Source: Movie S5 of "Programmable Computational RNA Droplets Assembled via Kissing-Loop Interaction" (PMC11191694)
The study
The authors build condensates, in a cell-free buffer, from synthetic branched RNA motifs. Each motif is made of six RNA strands and has four arms ending in kissing loops, hairpin loops that pair with those of other motifs. Two further extensions carry single-stranded toeholds, each designed to bind one specific microRNA (m1 or m2). The authors add different microRNAs and film the condensates.

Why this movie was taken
It is one of a set of films with different inputs (m1 and m2 together, either alone, buffer, or m3 and m4). Here the input is m3 and m4, two microRNAs unrelated to the ones the toeholds were designed to bind. There are no cells. The green signal is the RNA, stained with the nucleic acid dye SYBR Gold and seen by confocal microscopy at 30 °C. Single panel; the printed clock (h:m:s) runs from 00:00:00 to 01:00:00. Scale bar 50 µm.

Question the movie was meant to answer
What happens to the shape, number and brightness of the RNA condensates over time after m3 and m4 are added?

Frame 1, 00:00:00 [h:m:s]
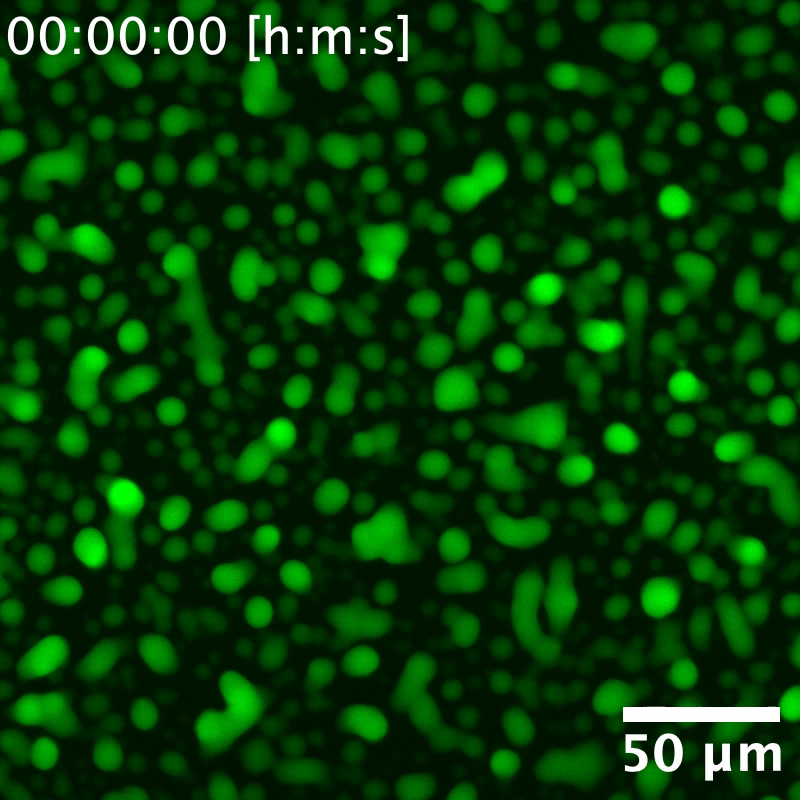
The RNA motifs have condensed into a dense population of droplets. Each motif is six strands folded into a four-armed junction, and its kissing loops pair with those of neighbouring motifs. With four such contacts apiece, the motifs join into a network that separates from the buffer. Each contact is reversible, so motifs can swap partners, and in related nucleic acid condensates this lets the material flow and fuse like a viscous liquid.

The toeholds are the input sites of an AND gate. By design, m1 or m2 alone displaces one strand but leaves all four kissing loops on the motif; only both together should lower its valency and dissolve the network. In DNA nanostars, lowering the valency by strand displacement does dissolve droplets [PMC10907372]. Because m3 and m4 should find no matching toehold, this film tests whether the droplets ignore the wrong RNA.

At time zero the network is intact: SYBR Gold reports RNA concentrated in the droplets, with little in the buffer between them. Many droplets are rounded and roughly 10 µm or smaller, as surface tension would favour, but others are bent rods, dumbbells and lobed bodies up to about 40 µm long. These look like droplets that joined and have not finished relaxing, which suggests a viscous material, although adhesion to the glass could also hold such shapes. The brightness differences may reflect droplet thickness or focal height as much as RNA density.

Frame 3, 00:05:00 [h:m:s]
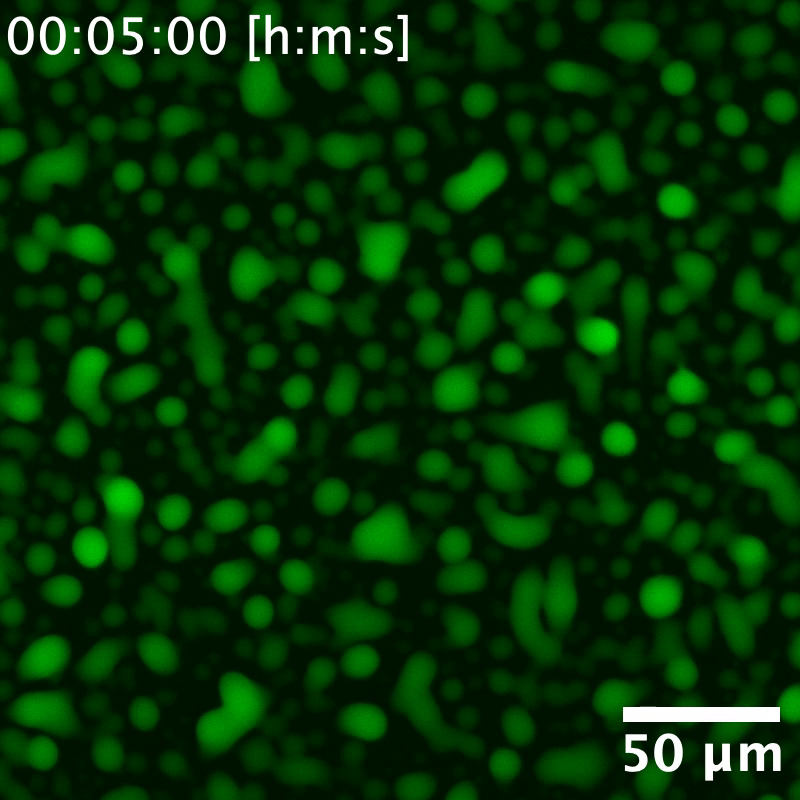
The network is still holding at five minutes, and the droplets are fusing rather than dissolving. Where two droplets were joined by a waist, RNA has flowed into the neck: the dumbbell in the upper part of the field is now a smooth rod, the two-part droplet near the centre has become one body, and a bright oval droplet has rounded up. Several faint neighbours have merged into longer bodies. Surface tension probably drives this, as kissing loops break and re-pair so that motifs can move. Relaxation over minutes at this size supports the viscous-liquid reading. The long rods and crescents have barely changed, so adhesion to the glass probably holds some of them.

SYBR Gold has dimmed by roughly 30% at the centre of isolated droplets, yet these have widened slightly, by about 7%, and the buffer stays dark. Dissolving droplets should shrink instead. The buffer-only film drops just as fast over the same five minutes, so this dimming needs no microRNA; bleaching, dye redistribution, or droplets flattening or slipping out of the optical section are all possible. So far, m3 and m4 cause no visible breakdown.

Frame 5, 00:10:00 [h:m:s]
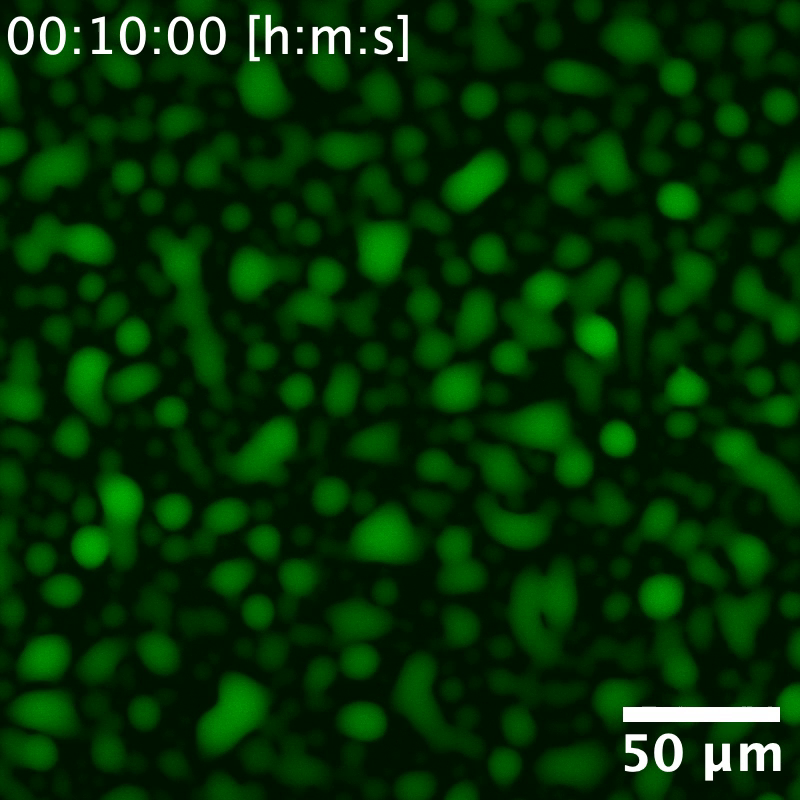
The droplets are still coarsening: RNA flows across the contacts between neighbours, so separate bodies become fewer and larger. The two parallel rods have joined along their sides, leaving a small pocket of buffer between them. The notched body near the lower edge and the two-lobed one left of centre have largely filled their waists. A V-shaped body at the right has become a solid wedge, and several rounded droplets have new bridges to their neighbours.

The joined bodies do not all become spheres. The long rod does not shorten; it has taken in small droplets at both ends, and tapered tails and a pointed tip persist. This strengthens the case for liquid RNA held at its edges by the glass. Isolated droplets are now about a tenth broader than at the start and dimmer, with softer edges, so spreading on the glass may bring neighbours into contact and add to the dimming, although a shift in focus could contribute.

The buffer stays dark and no large body shrinks or breaks apart, so m3 and m4 still show no sign of dismantling the kissing-loop network.

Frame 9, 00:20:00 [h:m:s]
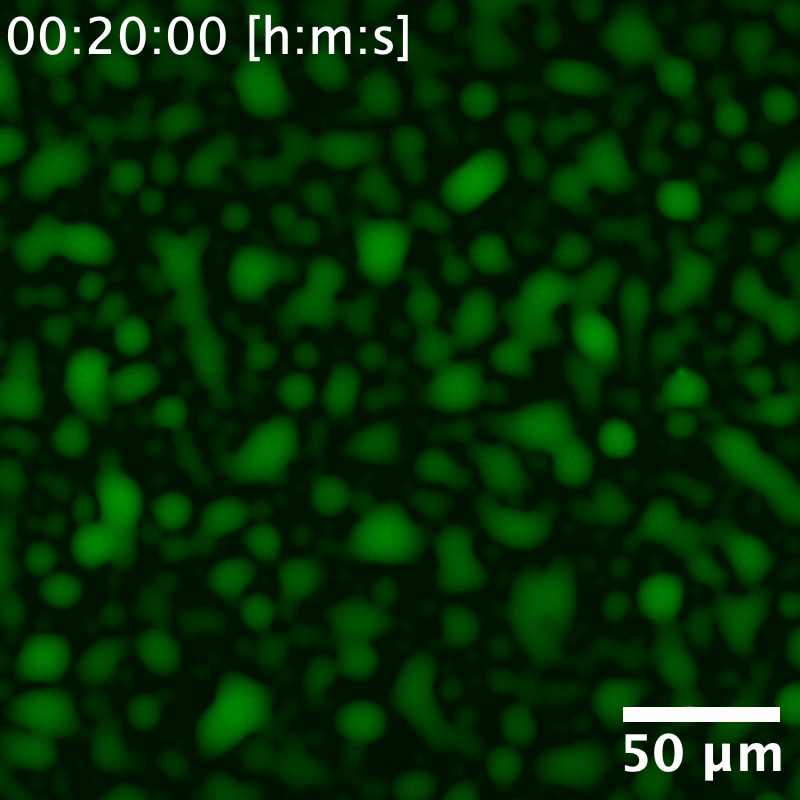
The droplets keep fusing, and the RNA still flows as a connected liquid. Buffer has been squeezed from the pocket between the paired rods, leaving one solid body. Near the centre right, a bright round droplet has drained into the dimmer body below it, and that body has also linked to a third droplet. Right of centre, a tapered body and its round neighbour, which met by a thin bridge at ten minutes, now share a broad neck, and at the left a bright droplet has joined the one above it. Brightness evens out across these joints, probably because tall, rounded droplets level into flatter ones as motifs re-pair their kissing loops.

Isolated droplets are the useful comparison: the lone sphere right of centre stays close to 11 µm across yet has dimmed by about 15% since ten minutes. Its steady width argues against dissolution from the edge. Bleaching could dim it, but the buffer-only film hardly dims over this interval, so a change in focus or a slight loosening of the network remains open. Fusion lowers the droplet count without visibly dissolving RNA, and the crescent and long rod remain probably pinned. At 20 minutes, m3 and m4 still cause no visible disassembly.

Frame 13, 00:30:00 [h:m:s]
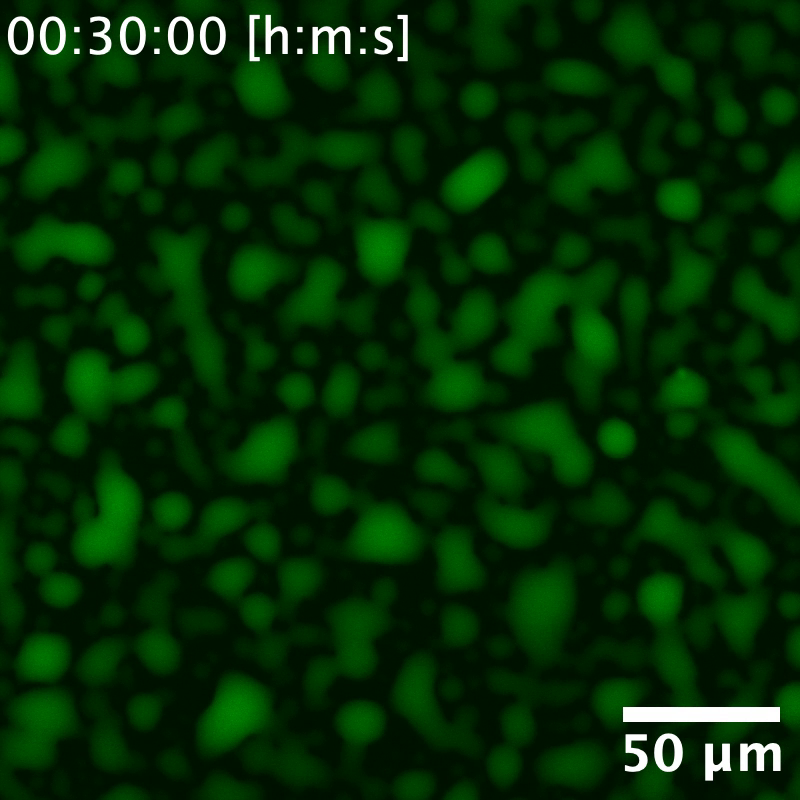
The RNA is still fusing, but only where droplets already touch or nearly touch, while most of the others keep their outlines. At the left, the bright oval droplet and its smaller neighbour were separated by a thin gap of buffer and are now bridged. Below them, the two-lobed droplet has lost the seam between its lobes and become one smooth, bent body. The upper-left dumbbell has evened out into a rod, and the two droplets near the lower-left corner have merged. The tapered body right of centre and its round neighbour have evened into one bent body.

The droplets barely move, so new contacts probably come from edges creeping along the glass or from local flow, rather than from drifting droplets colliding. That would slow coarsening as touching pairs are used up, and about half as many joinings occur in this ten minutes as in the ten before.

The lone sphere and the long rod keep their size, and the buffer stays dark. Half an hour with m3 and m4 has left the kissing-loop network intact yet still able to flow.

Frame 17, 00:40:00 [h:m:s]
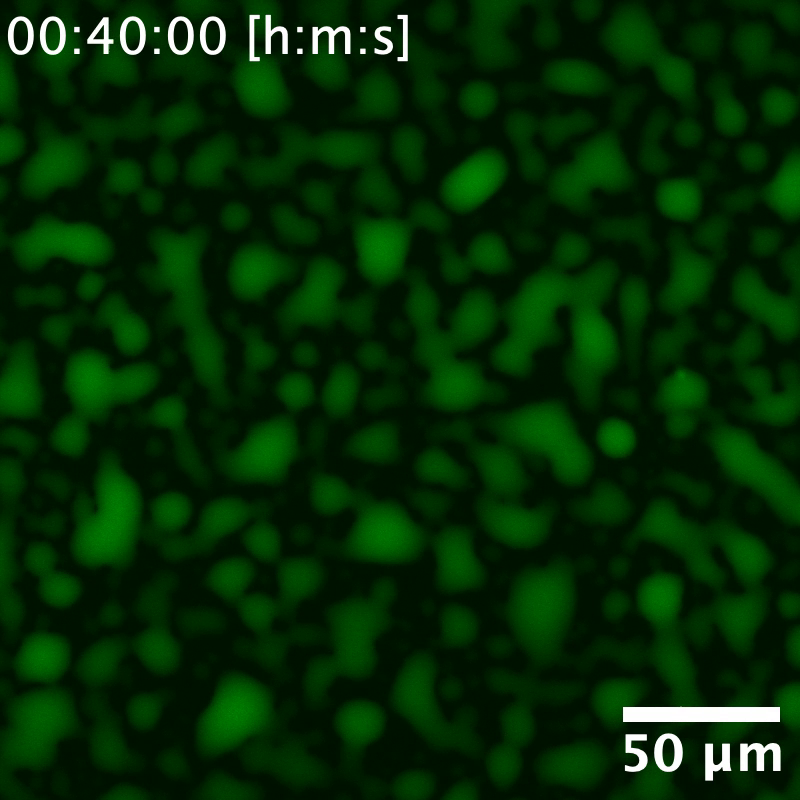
The RNA network is relaxing more slowly now: few new contacts form, and most of the flow runs through joints that already exist. The clearest new joint is right of centre, where the round droplet with a bright tip has merged across a thin line of buffer with the small droplet beneath it. At the left, the bridge between the bright oval droplet and its neighbour has thickened and evened out, the oval has also begun to bridge to a smaller droplet below it, and the small dumbbell just above has become one pear-shaped body. The bent body below them has partly filled its notch. Also right of centre, a bright oval droplet has blended into the dimmer RNA above and below it.

Motifs are therefore probably still exchanging kissing-loop partners, so the droplets do not behave as a fully set gel. The slowdown probably reflects a shortage of touching neighbours and pinning on the glass, although gradual stiffening of the network could contribute.

The lone sphere and long rod keep their size, and no RNA haze builds up in the buffer. Forty minutes with m3 and m4 still brings no visible disassembly.

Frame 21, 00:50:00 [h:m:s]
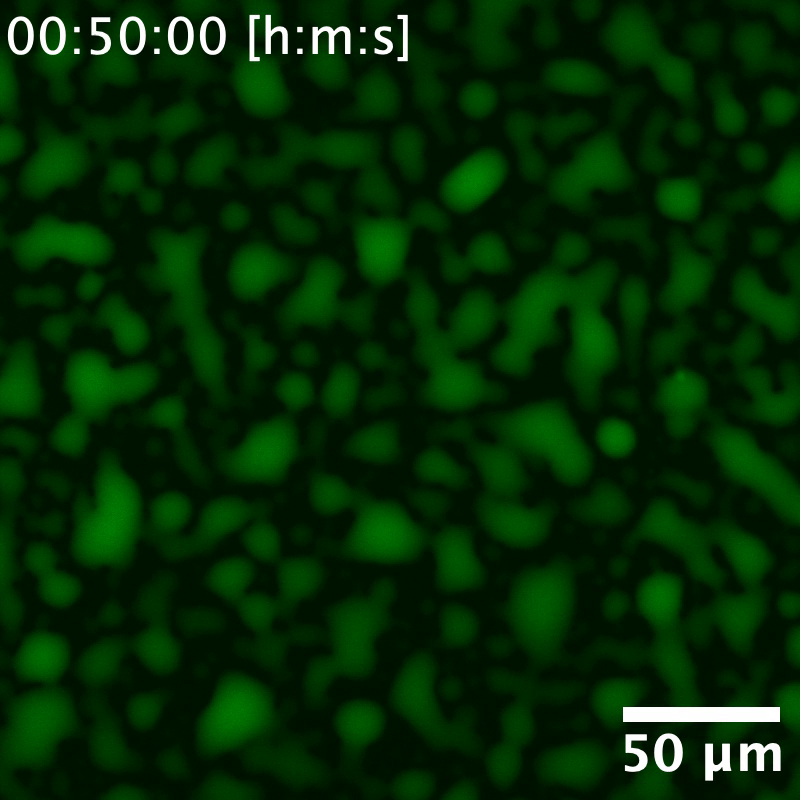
The network has nearly stopped rearranging: I see no clear new fusion, and the remaining flow is confined to joints already made. At the left, RNA has filled more of the corner between the bright oval droplet and its side arm, so the neck is broader. The notch in the bent body below is slightly shallower, and right of centre a round droplet has blended further with the small one beneath it.

These small changes show that some motifs can still move, presumably by swapping kissing-loop partners. Most droplets, including the long rod and other non-round bodies, keep their outlines, which fits pinning on the glass. Stiffening of the network remains possible, since shape alone cannot separate the two.

The lone sphere keeps its size and the droplets dim little further, while the buffer stays dark. After 50 minutes, m3 and m4 have caused no visible disassembly, as expected if neither can open the motifs through the toeholds.

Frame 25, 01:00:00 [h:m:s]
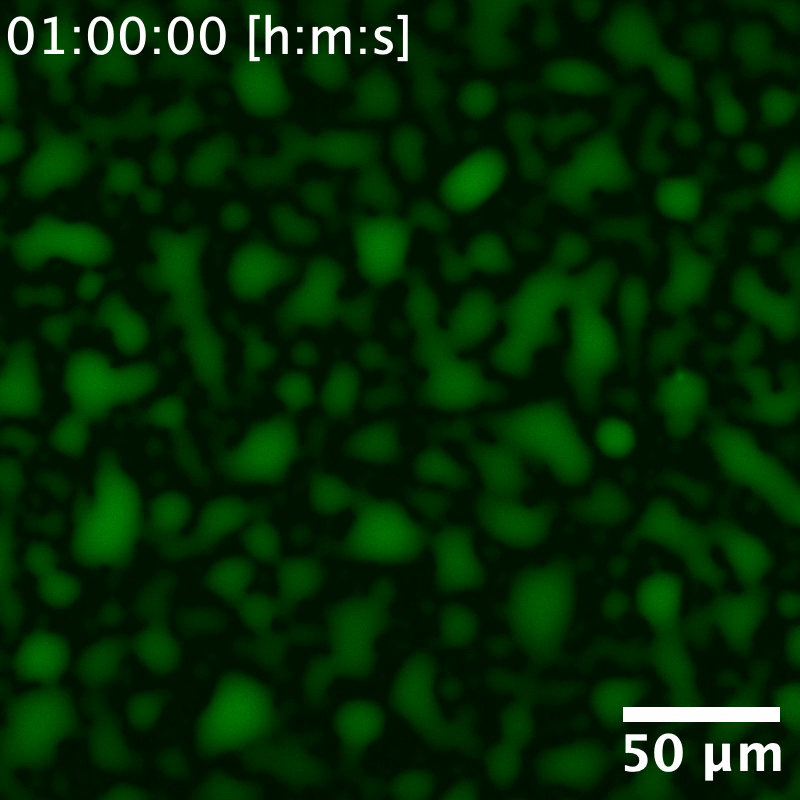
The network is close to arrest but still creeps. Right of centre, the round droplet and its lower partner have blended further into one pear-shaped body. At the left, the neck between the bright oval droplet and the smaller droplet below it was already present at 50 minutes and has filled only slightly. Nearly everything else keeps its outline and brightness, including the long rod and the lone sphere.

Over the hour, fusion roughly halved the number of separate bodies, from about 260 to 130, and left them larger and smoother. SYBR Gold at the centre of isolated droplets fell to about 60% in ten minutes and 40% by the end, while these droplets widened by about a tenth and no RNA haze built up in the buffer. Most motifs therefore apparently stayed in the network, with kissing loops still exchanging partners, as expected if m3 and m4 cannot engage the toeholds. The companion films supply the comparison: with buffer alone the droplets coarsen just as much, so this needs no microRNA, whereas with m1 and m2 together nearly all the droplet signal is gone by 20 minutes.

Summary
Each RNA motif has four arms ending in kissing loops, which pair reversibly with those of other motifs. The motifs therefore form a network that condenses into droplets but can still flow. The toeholds make an AND gate: m1 and m2 together should lower the motif's valency, while either alone leaves four kissing loops; m3 and m4 should not bind. At 00:00:00 the network was already condensed into many rounded droplets, bent rods and dumbbells. By 00:10:00 waists had filled, neighbours had joined, and SYBR Gold had dimmed sharply. By 00:30:00 the paired rods had become one solid body and the two-lobed droplet at the left had lost its seam. Between 00:40:00 and 01:00:00 RNA crept mainly through existing joints. Surface tension probably drove fusion as motifs exchanged partners, while adhesion to the glass probably held the long rod and other non-round bodies. The network coarsened and slowed, but never visibly came apart.

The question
After m3 and m4, the droplets became fewer, larger and smoother by fusing, and many stayed elongated or irregular. Separate bodies fell from about 260 to 190 at 00:10:00, 150 at 00:30:00 and 130 at 01:00:00. At the centre of isolated droplets, brightness fell to about 60% by 00:10:00 and then slowly to about 40%. The buffer stayed dark and isolated droplets widened by about a tenth, so this does not look like dissolution. The movie answers clearly for shape and number. In the buffer-only film the count falls equally and the first five minutes dim equally, so neither needs m3 or m4; with m1 and m2 nearly all droplet signal is gone by 00:20:00. Brightness is only partly answered: after 00:10:00 the buffer film levels off near 65% while this one keeps dimming, and one field of each cannot give the cause.

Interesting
Droplets fused with little drift, and isolated ones broadened as they dimmed, mostly in the first ten minutes. RNA may wet the glass and meet neighbours by creeping edges. I am moderately sure, because edges also softened, as a focus shift would do, and another kissing-loop RNA condensate showed no significant wetting on glass [PMC11289419]; z-stacks and differently coated glass would test it.

Fusion slowed while odd shapes persisted. Pinning and a shortage of touching neighbours probably explain this, but the kissing-loop network could also be very viscous or stiffen with age: in that other RNA system a fusing pair relaxed over about three hours [PMC11289419]. I am unsure which dominates. Photobleaching recovery within droplets of different ages, or fusion of freely suspended droplets, would separate them.

The slow late dimming is not matched in the buffer film. Different laser exposure or focus could explain it, but so could slight loosening of the network or a small loss of RNA. My confidence is low. Matched exposures, imaging a fresh field at one hour, and covalently labelled RNA would tell.

